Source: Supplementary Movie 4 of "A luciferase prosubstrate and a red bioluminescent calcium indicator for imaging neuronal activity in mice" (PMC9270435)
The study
The authors make a luciferase prosubstrate (ETZ, converted to the luciferin DTZ by esterases) and a red bioluminescent calcium indicator (BRIC), and test them in cells, brain slices and live mice.

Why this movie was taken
It tests the system in an awake, head-fixed BALB/cJ mouse. AAV carrying BRIC under the neuronal hSyn promoter was injected into the basolateral amygdala on both sides. ETZ was given by tail vein, and the mouse was imaged in a dark box with an EMCCD camera (1 s exposures, no emission filter). The protocol is 100 s of acclimation, then 13 footshocks (0.8 mA, 1 s each) at 40 s intervals. Pseudocolour shows bioluminescence intensity (colour bar 1000 to 4000); BRIC gives more light when calcium is higher. By the general procedure, pixels outside the signal region are set to zero and baseline decay is corrected. The white outline is presumably the mouse's body. No clock or scale bar is visible.

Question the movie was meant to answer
Does the bioluminescence from the brain change over the recording, and if so, when and where?

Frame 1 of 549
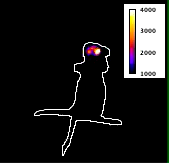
The mouse's basolateral amygdala (BLA) neurons are already emitting light, so prosubstrate has reached the brain and the reporter is working before any change can be judged. ETZ travels in the blood, enters the brain, and esterases cleave it to DTZ. BRIC, made only in AAV-infected neurons, oxidises DTZ and emits more light when calcium is bound. Spiking and synaptic input open calcium channels, so BRIC output should follow population activity, although it also depends on substrate supply.

In other work, BLA principal neurons receive pain-related input from thalamus and cortex, and footshock excites many of them as an aversive teaching signal. The experiment asks whether 13 shocks raise this light in an awake animal.

Two foci glow in the head, consistent with the bilateral injections. One reaches the top of the scale, while the other is nearer 2,500–3,000, joined by a weaker bridge. The asymmetry probably reflects unequal expression, depth or head angle rather than unequal calcium; the bridge may be light scattered by tissue and skull, or viral spread. The dark body is uninformative if pixels there were zeroed. This is presumably the pre-shock acclimation state, but one frame cannot separate resting calcium from expression and substrate level, and further increases in the brighter focus could be hidden by display saturation.

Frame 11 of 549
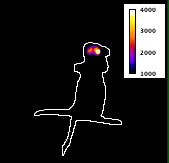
The BLA neurons hold a roughly steady baseline here, with no sustained rise or fall in calcium-dependent light. Both foci persist in place. The brighter one dips briefly and recovers, while the weaker one waxes and wanes around 2,000–2,800 and changes shape from one exposure to the next. These reversals set the flicker that a shock response must exceed, ideally on both sides and repeatedly.

Photon-counting noise in 1 s exposures through scattering tissue probably explains much of it. Spontaneous BLA firing in an awake, restrained mouse could contribute, but the two cannot be separated here. Slow substrate delivery or clearance would be a poor explanation for such rapid, reversing changes, and correction of baseline decay would hide a gradual trend anyway.

The bridge between the foci also shifts in shape, so its detail in the first frame should not be read as fixed anatomy. If playback starts with the protocol at about one frame per second, this is still acclimation, before any footshock.

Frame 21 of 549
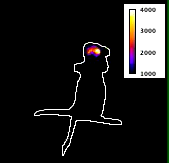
The BLA neurons remain at resting output, with no sustained change in calcium-dependent light on either side. The brighter focus dips once and returns to the top of the scale, while the weaker focus and the tissue between them fluctuate around 2,000–2,800. The midline looks fuller for a few exposures, then its lower part dims again, so this is flicker rather than activity spreading between the hemispheres.

The grainy patches in the weaker focus are unlikely to be groups of neurons switching on and off. The BLA lies several millimetres deep in the mouse brain, and scattering on the way out should blur its light over millimetres. A real population response should therefore lift a whole focus smoothly, whereas small patches that rearrange between exposures fit photon noise better.

The brighter focus keeps its place, which supports a fixed pool of expressing neurons with an adequate substrate supply over this short interval.

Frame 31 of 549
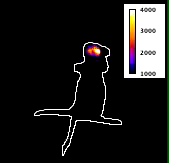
The BLA neurons on both sides give a brief, shared rise in light, the first change that stands above the earlier flicker. By frame 24 the weaker focus climbs above 3,000, the saturated core of the stronger one widens, and the tissue between them brightens. Both are falling by frame 26 and near baseline by frames 28–29; the brighter core in the current frame is within the usual flicker.

A smooth, bilateral lift suits a synchronous burst in which calcium enters many neurons and BRIC emits more light, then dims as calcium is cleared. Such a rapid reversal argues against slow substrate delivery. Head movement or a common detector fluctuation remains possible.

The cause is unclear: spontaneous arousal or a footshock would both fit. Earlier notes leaned towards acclimation, but 549 one-second frames cannot cover the roughly 600 s protocol, so the movie may start later or be resampled. Similar rises at regular spacing, every 40 frames if one frame is one second, would support shocks.

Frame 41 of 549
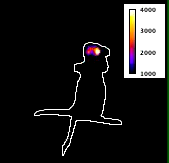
The BLA neurons settle to the low end of their resting output, with no second burst like the one near frame 24. The weaker side slips from about 2,700 to about 2,200, still within its earlier flicker. The stronger side brightens briefly at frame 36, dims at frames 38–39 and is back near the top of the scale by frame 41. That single brightening is too short and small to call a response.

If the earlier rise was neuronal, calcium has since been pumped out or buffered and BRIC has returned to its resting emission. Local inhibition might also hold firing down after a burst, but a dip this small cannot show that. Running short of DTZ is unlikely, because the stronger side recovers within a couple of frames.

The tissue low on the midline has dimmed to about 1,500, separating the two sides more clearly. This fits two expressing pools whose scattered light overlaps, though photon noise also shapes the gap.

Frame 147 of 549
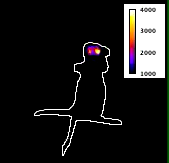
The BLA neurons give three more brief, shared rises in calcium-dependent light, peaking at frames 65, 104 and 144, so the burst near frame 24 now repeats about every 40 frames. Each builds over two or three frames, lifts the weaker side from about 2,000–2,100 to about 2,900–3,100, widens the saturated core of the stronger side and fills the tissue between them, then fades within a few frames.

At one frame per second this is the footshock spacing, so these are probably shock responses: pain-related input depolarises many BLA neurons on both sides, calcium enters and BRIC brightens, and pumps and buffers then clear the calcium. It would put the first shock near frame 24, with most of acclimation before the movie starts. A flinch at each shock could share the timing.

Between responses, resting output sags slowly, by about 6% from frames 31–59 to frames 111–139. Low values on the weaker side, as at frames 127 and 135, last only a frame or two and look like flicker. A gradual sag fits falling DTZ or incomplete decay correction at least as well as rising inhibition.

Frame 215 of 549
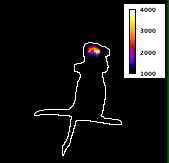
The BLA neurons give their fifth shared surge in calcium-dependent light, and the largest so far. The weaker side sits near 1,800–2,000 before it, starts up at frames 181–183 and reaches about 3,450 at frame 184, roughly 75% above rest, as the saturated core of the stronger side widens and the tissue between them brightens. It is fading at frames 185–186 and the weaker side is back near 2,000 by frame 187.

This surge keeps the 40-frame spacing of those at frames 24, 65, 104 and 144, and no similar bilateral rise falls between them. That makes footshock the best explanation: pain-related input probably drives both amygdalae together, calcium enters, and BRIC brightens until calcium is cleared over the next few seconds. A shock-evoked flinch that changes the light path could still share this timing.

The slow sag in resting output bottoms out before this surge and partly recovers after it, so DTZ has not run out. At frame 215 the stronger core is unsaturated and the midline is brighter, within the flicker. The next test is near frame 225.

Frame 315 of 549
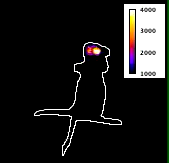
The BLA neurons on both sides respond three more times, peaking at frames 225, 265 and 305, so every expected shock time so far has a shared rise. The weaker side reaches about 2,900, 3,100 and 3,500 in turn. At frame 305 much of both sides and the tissue between them is at the top of the scale, the widest saturated area so far; the rise begins at frame 302 and is largely over by frame 308.

This regularity supports footshock as the trigger, with calcium entering many BLA neurons together and then being cleared. The foci keep their places, making a large head shift less likely, though a brief flinch remains possible.

Resting output also climbs, by about 12% from frames 191–219 to frames 271–299. The bright peak at frame 305 therefore stands on a raised baseline: on the weaker side it is about 47% above rest, less than the 75% at frame 184, so it does not show stronger recruitment. Lasting arousal could raise resting calcium in the BLA after repeated shocks, but changing DTZ supply or decay correction could do the same.

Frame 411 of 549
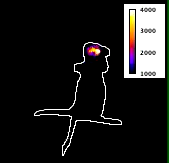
The BLA neurons respond at both expected shock times in this stretch, with shared rises peaking at frames 344–345 and 384. The first takes the weaker side to about 3,650, its highest value so far, from a rest near 2,400. The second lifts it to about 3,200 and broadens the saturated core of the stronger side, but lasts only frames 383–385; by frame 386 the weaker side is back near 2,500. The population burst is thus over in a few seconds, as expected if calcium entry is brief and clearance prompt.

No comparable lift occurs between these times. The brightening of the bridge and adjoining weaker side at frame 411 is patchy, and the light summed over both sides does not leave its usual flicker, so it is poor evidence of a population burst.

The emission now looks grainier, with frame-to-frame flicker on the weaker side about twice that at the start. As DTZ is used up or cleared, fewer photons would arrive, and decay correction would probably magnify their noise along with any signal. Both foci persist, so the expressing neurons still have usable substrate.

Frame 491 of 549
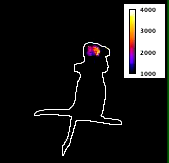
The BLA neurons respond twice more on schedule, with shared rises peaking at frames 424 and 463. They lift the weaker side to about 3,100 and 3,350, roughly 30% and 50% above rest, while the saturated core of the stronger side widens and the tissue between them fills in. Each stands well above rest for only about two frames, briefer than most earlier responses. The bright bridge still visible at frame 466 comes after the peak and may be a fading tail or noise.

These are the eleventh and twelfth responses in the series, so shock-driven calcium entry continues late in the train. The shorter rises could mean that fewer BLA neurons are recruited, or that they fire for less time, as the shocks repeat. With this much noise, adaptation cannot be told from chance.

Between and after them the neurons drift to a lower resting output; by frame 491 the weaker side is near 2,000 and the stronger side near 2,700. Frame-to-frame flicker on the weaker side is now nearly three times that at the start. Falling DTZ probably contributes to this patchy, low output, but the saturated core at frame 486 argues against substrate exhaustion.

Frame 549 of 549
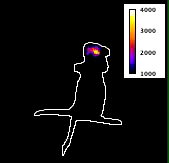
The BLA neurons give a last shared rise at frames 503–505, then no other before the recording ends. The weaker side reaches about 2,850 from a rest near 2,050 and the stronger side peaks at frame 503, with saturation returning to its core. This is the thirteenth response, 480 frames after the first, matching the thirteen shocks at one frame per second.

No bilateral lift appears near frame 545, when the rhythm would have brought another. The rises therefore stop when the shocks should stop, which argues against a rhythm generated by the animal or the camera and for pain-related input as the driver. A flinch would stop with the shocks too, so the movie alone cannot exclude it.

Resting output falls to its lowest of the recording, near 1,900 on the weaker side, and its bright patches change shape within a few frames, as at frame 519. Such rearrangement fits a falling photon supply as DTZ is used or cleared, with noise enlarged by decay correction, better than groups of neurons switching on and off. Declining arousal could also lower calcium, but the two cannot be separated here.

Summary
The expressing basolateral amygdala (BLA) neurons glow throughout: esterases turn blood-borne ETZ into DTZ, and BRIC oxidises it, giving more light as calcium rises. Two foci fit the bilateral injections and keep their places. At rest the weaker side averages about 1,900–2,450 and the stronger side reaches the top of the scale in many frames.

The neurons brighten together thirteen times, peaking near frames 25, 65, 104, 144, 184, 225, 265, 305, 344, 384, 424, 463 and 505, 40 frames apart. At about one frame per second this matches the thirteen shocks, with the movie starting late in acclimation. A typical rise builds over about three frames, peaks about 30–75% above rest on the weaker side and is nearly gone about three frames later. Pain-related input probably drives calcium entry, then clearance and buffering return BRIC to rest. In rats, BLA principal neurons give excitatory calcium transients to footshock [PMC9018846]. Flicker on the weaker side nearly triples by the end, probably because DTZ declines and decay correction enlarges photon noise.

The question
Yes, the brain's light changes, in brief rises every 40 frames that involve both foci and the tissue between them. The movie answers when and where clearly. All thirteen expected times have a bilateral rise, the smallest still clearly larger than any off-schedule fluctuation in the light summed over both sides, and none follows near frame 545. Shock times are not marked, so the link to shocks rests on this spacing and number.

A flinch could share the timing, but the light rises across both sides, including their outer edges, whereas a simple sideways shift would dim one edge. In related work using the same shock protocol, mice carrying a calcium-insensitive bioluminescent protein showed minimal or no change [PMC12351538], which favours calcium. Scattering prevents assignment to particular cells, and saturation hides the true size of the response on the stronger side.

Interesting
Response size does not grow steadily. The highest peaks, at frames 305 and 344, stand on a raised baseline, and the largest fractional rise is at frame 184. Averaged over five frames, the weaker side rises 21–39% in the first ten responses and 12–21% in the last three, though the overall trend is not statistically secure. This could be adaptation, or noise as DTZ falls. Confidence is low. Repeating the train with a late second dose of substrate, and analysing raw counts, would separate these.

Resting light runs low around frames 110–180, is about 20% higher around frames 310–380, then falls to its lowest at the end. Rising arousal or fear could lift resting BLA calcium, but substrate supply or correction could do the same. Confidence is low. A no-shock session after the same ETZ dose, with pupil or heart-rate recording, would test it.

After each response the light averages about 4% above rest for five to eleven frames, then returns without a consistent undershoot. Continued firing, slow calcium clearance or slow release of calcium by BRIC could explain this tail. Confidence is low to moderate. Fibre photometry with a faster indicator, while silencing BLA interneurons, would show which.

